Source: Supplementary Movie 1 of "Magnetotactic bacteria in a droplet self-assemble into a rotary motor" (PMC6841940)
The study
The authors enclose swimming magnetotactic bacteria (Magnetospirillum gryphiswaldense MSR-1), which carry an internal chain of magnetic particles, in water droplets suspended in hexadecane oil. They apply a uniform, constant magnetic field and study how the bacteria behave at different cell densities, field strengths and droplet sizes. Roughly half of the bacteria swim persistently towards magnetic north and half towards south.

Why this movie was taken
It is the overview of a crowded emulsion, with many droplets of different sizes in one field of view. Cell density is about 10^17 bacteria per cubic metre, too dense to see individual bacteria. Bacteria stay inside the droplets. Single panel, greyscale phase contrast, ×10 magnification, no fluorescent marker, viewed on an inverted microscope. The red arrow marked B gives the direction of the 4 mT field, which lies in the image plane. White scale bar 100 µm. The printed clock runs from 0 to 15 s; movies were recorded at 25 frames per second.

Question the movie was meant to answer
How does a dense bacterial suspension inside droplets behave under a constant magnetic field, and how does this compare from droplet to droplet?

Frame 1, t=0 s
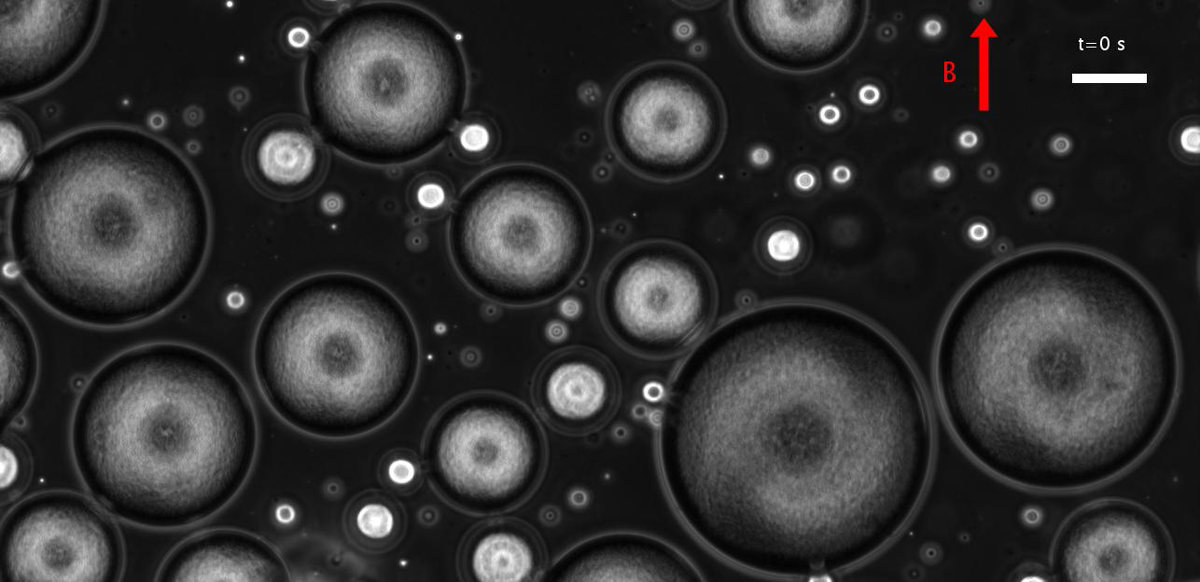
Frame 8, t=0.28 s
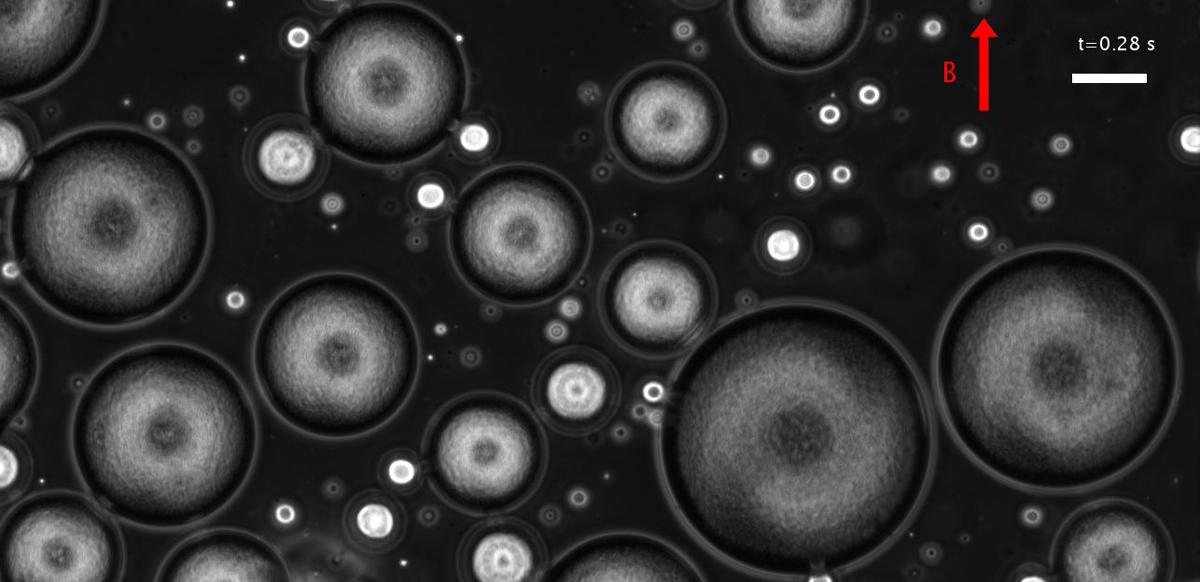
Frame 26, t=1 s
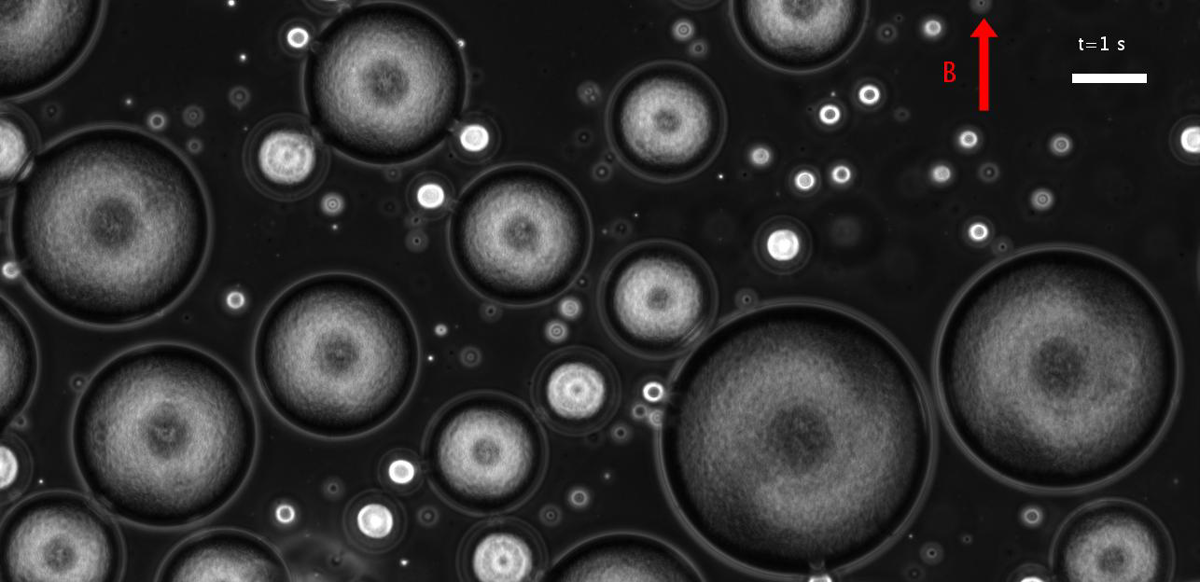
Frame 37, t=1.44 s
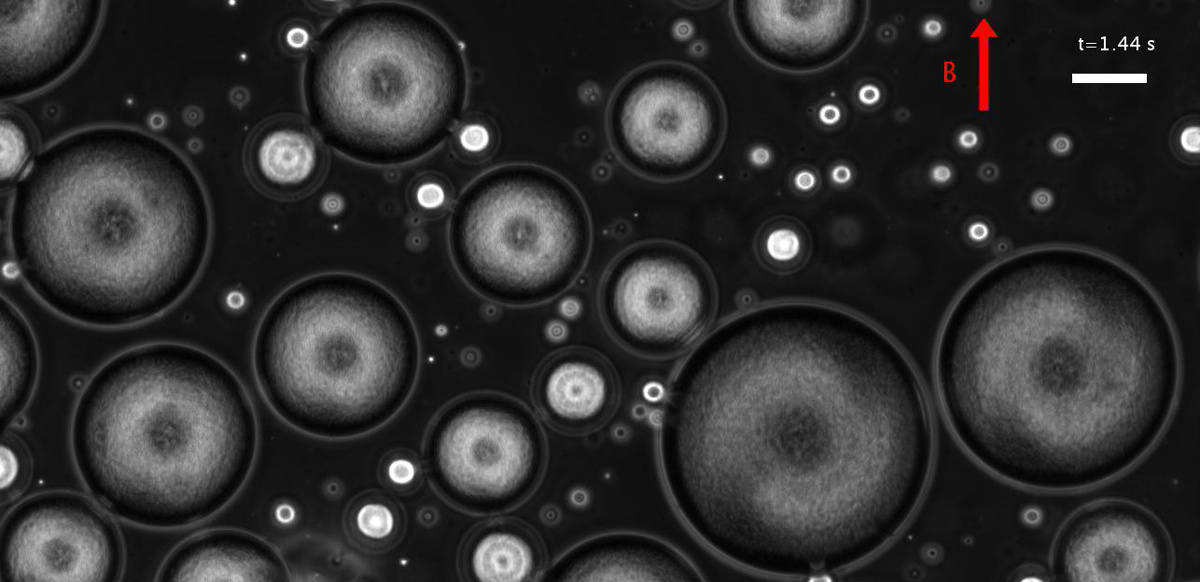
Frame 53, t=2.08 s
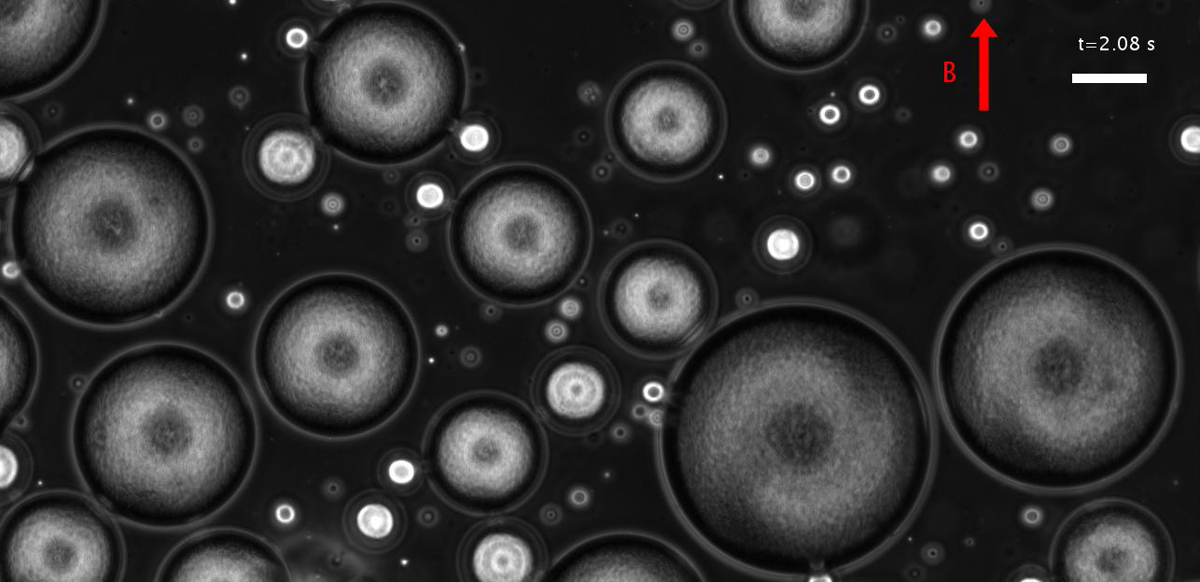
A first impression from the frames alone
The lone anticlockwise droplet may have had its sense chosen by its larger neighbour. The notes measure stable anticlockwise drift of 4–5 µm/s for 15 s while 13 other measured droplets turn clockwise. It sits close beneath the much larger, clockwise second-largest droplet, whose lower surface drags oil in the direction that would turn this droplet anticlockwise, like an idler gear. Inference: oil around a single rotor counter-rotates a passive neighbour, but a rough far-field estimate from a 10 µm/s surface speed gives well under 1 µm/s at mid-radius. Passive dragging alone therefore looks too weak, and the droplet probably has its own motor running in the other sense. Neighbour flow could still tip a bistable motor at start-up. Against this, the largest and second-largest droplets almost touch and both turn clockwise, so any such coupling cannot always win. Attachment to the chamber ceiling instead of the floor is another possible cause of reversed sense.

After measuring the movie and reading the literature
The lone reverse-turning droplet is an ordinary minority case
One droplet of 19 scored really turns the opposite way, driven most likely by its own bacteria; the authors already report such minority droplets, even among well-separated ones, and nothing measured shows that its larger neighbour chose its direction, although the start-up was not filmed.

Why this droplet took its sense cannot be tested here: start-up was not filmed, no droplet is restarted or moved, and part of the droplet lies outside the frame.

The observation stands. One of 19 droplets scored, at lower right, turns anticlockwise at all ten radii and in all 15 time bins; its signal is 27 times the shuffled-frame maximum, and the other 18 are clockwise in every block. Four of those are largely cut by the frame. The quoted 4-5 µm/s is probably about twice too high, because the movie's scale bar disagrees with Fig. 1a of the same field.

What drives it is most likely its own bacteria. Dragged fluid should move fastest at the surface; this droplet peaks near 0.4 of its radius, as clockwise ones do, although no passive droplet was available for comparison. Its core rate is within the range of its four size mates, fourth of five. The neighbour's far-field drive is about 3% of the core rate but 13% of the droplet's outer-layer rate (20% from all droplets), so it is small rather than absent, and near-contact drag may be larger. An isolated droplet in Movie 7 turns stably anticlockwise after field reversal, so that state needs no neighbour.

Did the neighbour choose the sense? Using measured rates, the droplet ranks 5th of 19 for single-neighbour drive and 6th for total, higher than the 10th for total I found with equal rates. That modestly favours the idea. But the four droplets with more drive on both counts are clockwise, and of nine droplets with a larger neighbour within 20 px, eight are clockwise. Chance suffices: with 84% clockwise, one or fewer reversed among 19 has probability 0.17.

The source paper largely answers the question. Its caption names this droplet, Fig. 3d plots both senses, and the review file reports equal average speeds. Methods say only droplets about a diameter apart were studied, to avoid coupling, so reversed droplets apparently occur without close neighbours, which is the first reader's own refutation condition; it depends on the 84% having been counted in those droplets. The authors thus considered coupling, but did not propose that it picks the sense.

Nearest opened work is PMC6203773, where vortices sharing one bacterial fluid set each other's sense. What is left as new is only an untested small bias at onset. A hint that like-turning neighbours slow each other rests on two droplets and has counterexamples. Overall: a true observation, already reported, with an unsupported cause.

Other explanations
A. Neighbour chose the sense at start-up (about 6%). For: right sign, small gap; by single-neighbour drive C ranks 5th of 19 and by sum 6th, so it is above average (10th by sum when equal surface rates were assumed), and within its size class only H has a larger single-neighbour drive. Against: H, O, P and Q all have more drive than C on both weighted counts and are clockwise; of 9 droplets with a larger neighbour within 20 px rim to rim, 8 are clockwise. A field applied to all gives a neighbour no obvious head start; rotation builds over seconds (Fig. 5b; Movie 4) [inference]. Not excluded as a small bias.
B. Passive idler gear (about 2%). Against: drive too weak, wrong radial profile. For: near-contact flow not modelled.
C. Held at the ceiling (about 1%). Droplets sediment on the bottom plate; the rim looks like others; changing plate would not mirror the projection [inference]. Height not measured.
D. Tracking artefact (<1%). Excluded by lags 1-3, radii, blocks, reversal and shuffles.
E. Different bacterial mix or field history: untested.

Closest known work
PMC6841940 (source; opened): this droplet, the 16% CCW minority, and a stated precaution against droplet coupling. Same observation. Left as new: only the untested idea that coupling picks the sense.
PMC6203773 (opened at passages): B. subtilis vortices in pillar arrays couple into antiferromagnetic order, and it cites connected chambers with ferro- or antiferromagnetic order. Same: neighbouring bacterial vortices set each other's sense. Differs: one shared bacterial fluid, no oil, no magnetic torque.
PMC10336088 (not opened; abstract): coupled light-driven micro-rotors, sense imposed.
PMC9365388 (not opened; abstract): single confined magnetotactic cells.
Nine searches found no paper on sense selection between bacterial droplets in oil.

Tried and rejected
Oil tracers as a test of C's own torque: points at its left rim and a particle (1016,533) to (1016,561) fit anticlockwise flow, but particles further left also move down, as the largest droplet's flow predicts, and one up-right of C follows the neighbour. Not decisive, so torque on the oil by C is not shown. Automatic rim tracks were contaminated by static diffraction rings. One lag-scrambled run gave 1.0 px/s, so shuffled-peak and block tests were added. The equal-rate drive ranking was replaced by measured rates, which moved C up from 10th to 6th by sum and down from 4th to 5th by single neighbour.

